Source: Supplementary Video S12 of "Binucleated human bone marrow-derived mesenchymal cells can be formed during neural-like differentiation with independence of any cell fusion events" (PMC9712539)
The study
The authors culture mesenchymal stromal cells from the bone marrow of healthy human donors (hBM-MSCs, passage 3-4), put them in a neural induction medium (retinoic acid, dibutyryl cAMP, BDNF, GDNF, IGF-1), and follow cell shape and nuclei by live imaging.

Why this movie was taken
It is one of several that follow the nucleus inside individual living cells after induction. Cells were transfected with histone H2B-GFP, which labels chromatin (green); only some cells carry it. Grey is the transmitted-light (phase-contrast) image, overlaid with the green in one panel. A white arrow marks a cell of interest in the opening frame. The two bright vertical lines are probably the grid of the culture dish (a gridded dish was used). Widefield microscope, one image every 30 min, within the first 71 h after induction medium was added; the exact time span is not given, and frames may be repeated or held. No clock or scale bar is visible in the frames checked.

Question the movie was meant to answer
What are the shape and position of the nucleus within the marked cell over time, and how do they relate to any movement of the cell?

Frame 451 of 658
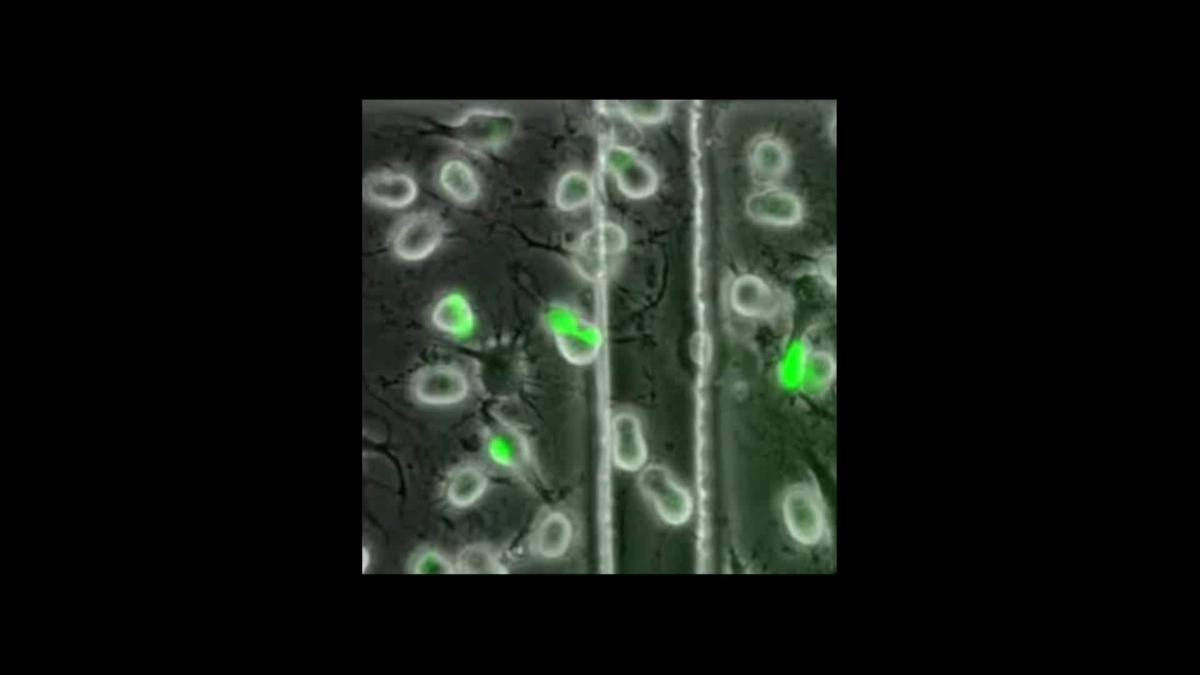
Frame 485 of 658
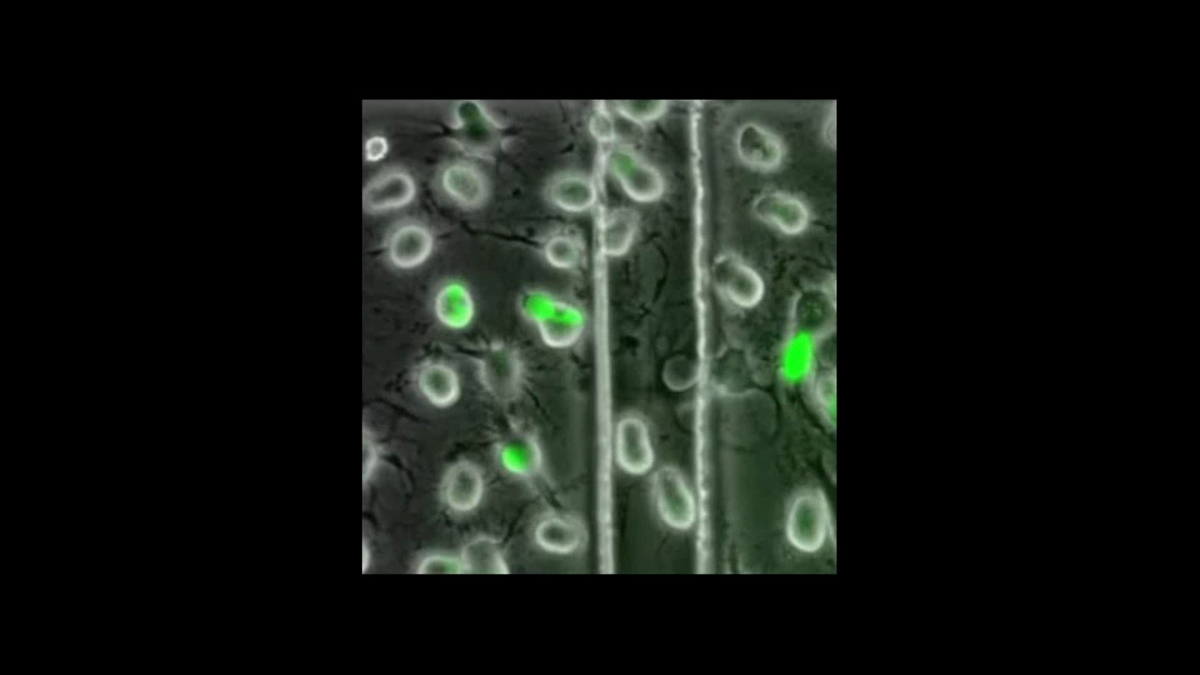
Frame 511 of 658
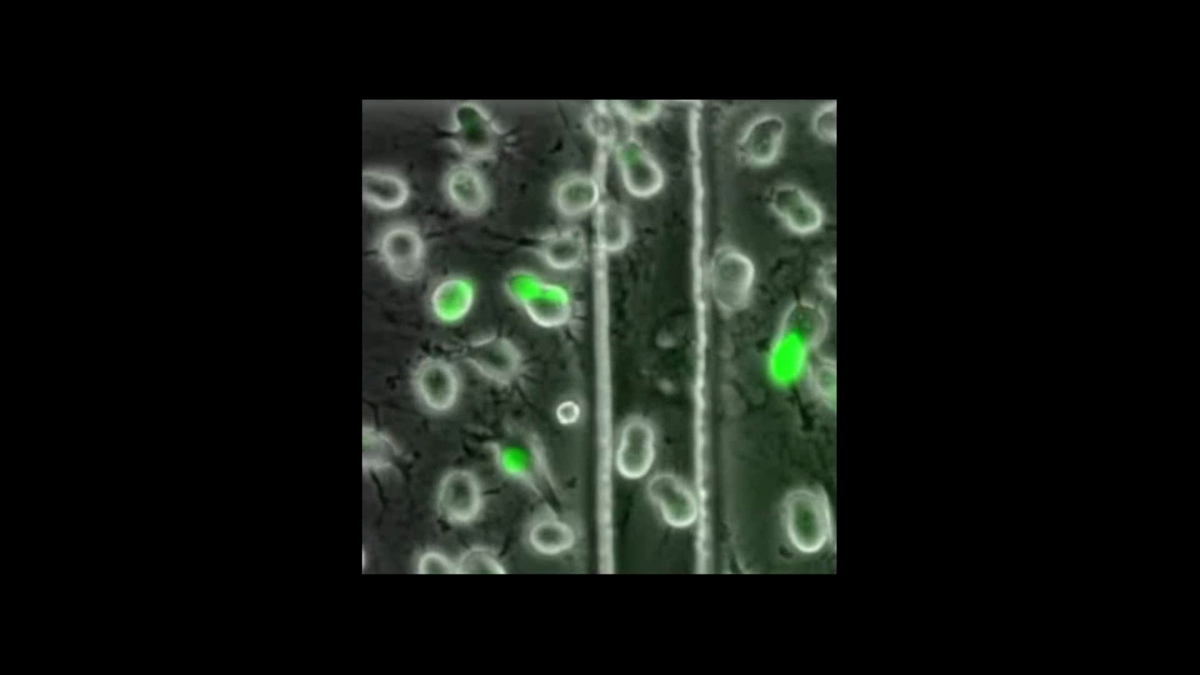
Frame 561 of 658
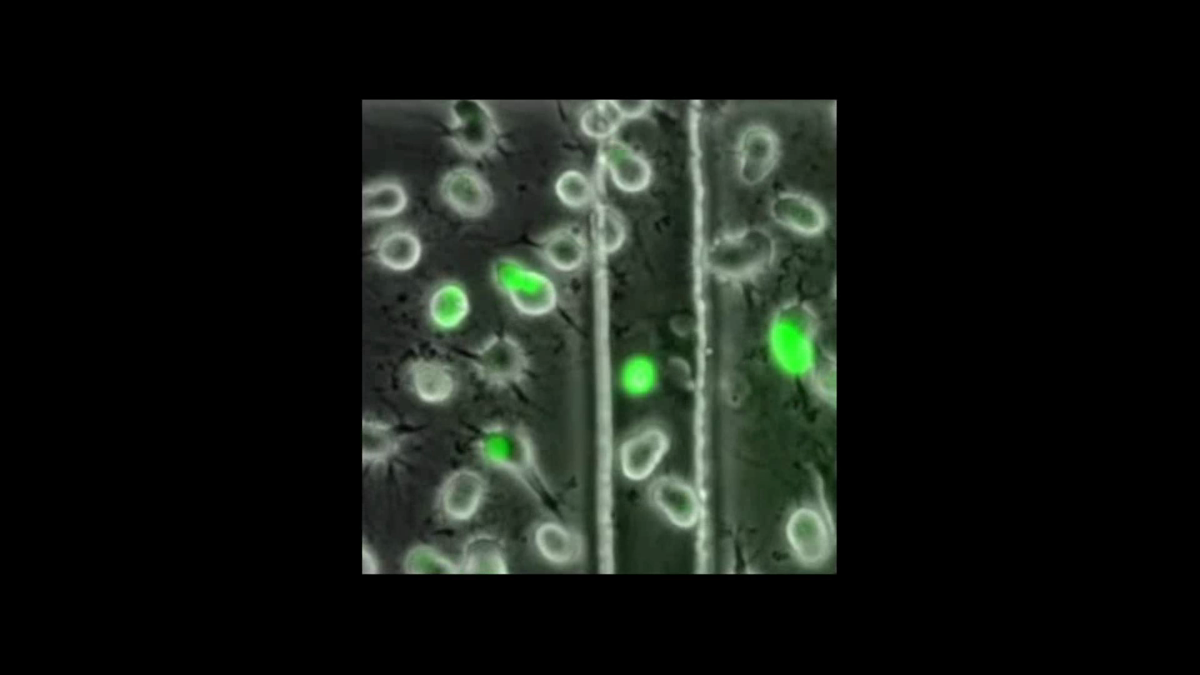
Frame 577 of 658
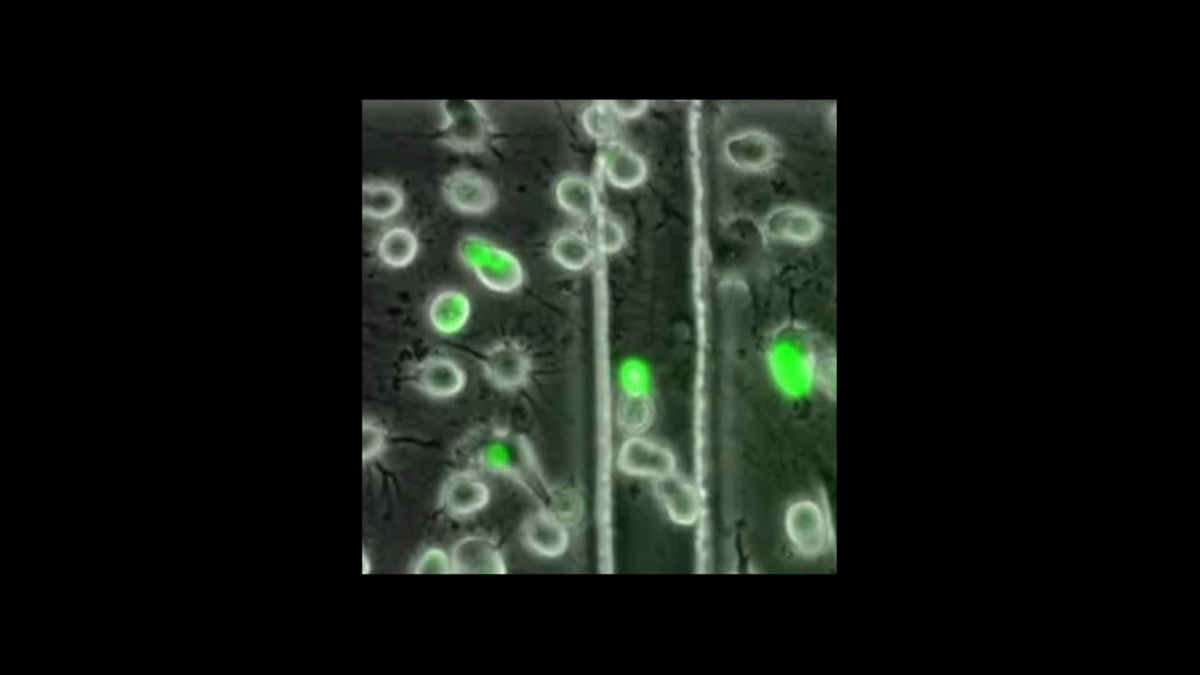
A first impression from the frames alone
The neck of the two-lobed nucleus lies close to the phase-bright rim, as if the nucleus straddles two parts of the cell. Seen: one lobe stays outside the haloed rim and one inside, with the narrowing near the rim, through advances and recoils. In several frames (511-524, 617) a dark margin surrounds the outer lobe. Inference: the outer lobe may sit in a thin flat front or a bleb, with a contractile ring or cortical edge pinching the nucleus between it and the thick rear. This would be a self-made constriction without an external pore, and lasting for hours. Alternatives are a lobe at another height, or a lobe lying over a neighbour.

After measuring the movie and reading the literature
Nucleus half-fills a bud; rim pinching not seen
In one rounded human stromal cell, the larger lobe of a two-lobed nucleus sits for about 12 hours in a thin bud of the same cell, and the nucleus is usually narrowest slightly inside the thick body rather than at the bud's mouth, which gives no support to the idea that the cell edge is pinching it.

What cannot be tested comes first: the movie has no membrane, actin or myosin label, no height information and no inhibitor, so no cause of the nuclear neck can be shown.

What is seen, in one cell. The stretch is 26 distinct images over 12.5 h. One lobe lies ahead of the bright-rimmed body and one within it in 26 of 26. In the channels carrying phase contrast with little green, the outer lobe has its own fainter halo, so it is not outside the cell but fills a bud. In the 23 images with sound outlines the bud's halo is dimmer than the body's (108 against 179) and the bud holds about 45% of the nuclear area. The nucleus does straddle two parts of the cell; that the bud is thinner is inferred.

What is not confirmed. The neck sits on the body side of the cell's waist in 23 of 23, median 11 px in a nucleus of 56 px. Drawn cells with the neck exactly at the waist can read up to 8.3 px, so 19 of 23 images show a real set-back and four (f499, f559, f583, f591) do not. The corrected distance is about 5-9 px, perhaps 2-4 um. Nor is the neck nearer to any part of the rim than the rest of the nucleus (closer in 8 of 23). The waist stays steady while the neck varies threefold. Weaker hints are an indented nucleus before any bud (one image) and a nucleus lying as one mass in a bud (four images), which overlapping lobes could mimic. A ring at the bud mouth is therefore unsupported, not excluded.

Elsewhere, one cell per movie. A lobe in a faint-haloed bud is clear in S9 and S16 and weak in S13. The set-back neck exceeds the test limit in 15 of 19 images in S9, 4 of 8 in S16 and 4 of 7 in S13, so it repeats clearly in one cell only.

Already known. The paper reports that moving lobed nuclei generate protrusions and prints this cell in Fig. 8a; Figs 4-6 show the same behaviour. Supplementary images could not be displayed; legends were read. The group's 2024 paper, PMC10848534, reports protrusions almost devoid of actin filaments and lobes at different heights. What remains is a small, mostly negative measurement.

Best reading, about 65%: a mobile lobed nucleus occupies a bud and the neck is part of its own shape. A confocal stack with membrane, actin and tubulin labels at the neck would decide.

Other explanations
1. Ring at the bud mouth pinches the nucleus (reader's inference): about 12%. For: the outline has a waist there, the nucleus crosses it, and 4 of 23 images allow coincidence. Against: 19 of 23 images; steady waist; neck no nearer the rim than the rest of the nucleus. Needed tests, not runnable here: z-stack with membrane, actin and phospho-myosin label; myosin or ROCK inhibition.
2. Lobes at different heights, so the neck is partly projection: about 30% as a contributor, compatible with the main reading. For: confocal stacks in the 2024 paper. Against: the narrowing persists over 12.5 h and several in-plane orientations, though it is shallow at f549-591.
3. Outer lobe over a neighbour or a second nucleus: under 5%. Against: one outline encloses both and they derive from one labelled nucleus; a 30 min gap at f441-449 with a large rearrangement limits this slightly.
4. Display artefact: under 5% for the bud. Green is saturated: median neck width runs 10.9-21.4 px with threshold, but its position does not.

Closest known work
PMC9712539 (source, opened): same cell; lobed nucleus movement makes protrusions. Left over: the neck position relative to the waist.
PMC10848534 (same group, 2024, opened by passages): nearest other paper. Same: lobed nuclei make one or two protrusions; lobes in different z-planes. Adds: protrusions almost devoid of actin filaments, tubulin at the rim. Differs: no test, in the passages read, of where the nuclear neck lies relative to the cell waist.
Abstracts only: PMC4522647, PMC8253594 (leader blebs, bleb necks, confined cancer cells); PMC10309577, PMC12307229 (leukocyte nuclei).
Left as new: only a small, mostly negative measurement in one cell, with one clear repeat.

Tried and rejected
Polar ridge outlines failed in about half the images and put neck-to-waist distance no better than chance (median 8.7 px, null 7.5, p=0.77); replaced by watershed. f459, f467, f575 dropped for bad outlines. First run on other movies crashed, redone. Gap between the nuclear notch and the cell's shoulder: nearer side median 8.9 px, against 7.7-9.0 px in straight and 2.8-6.1 px in bent drawn cells with zero offset; it does not separate the readings for a straight nucleus, so it is not used. The wider drawn set raised the zero-offset limit from 6.2 to 8.3 px, against my first count.

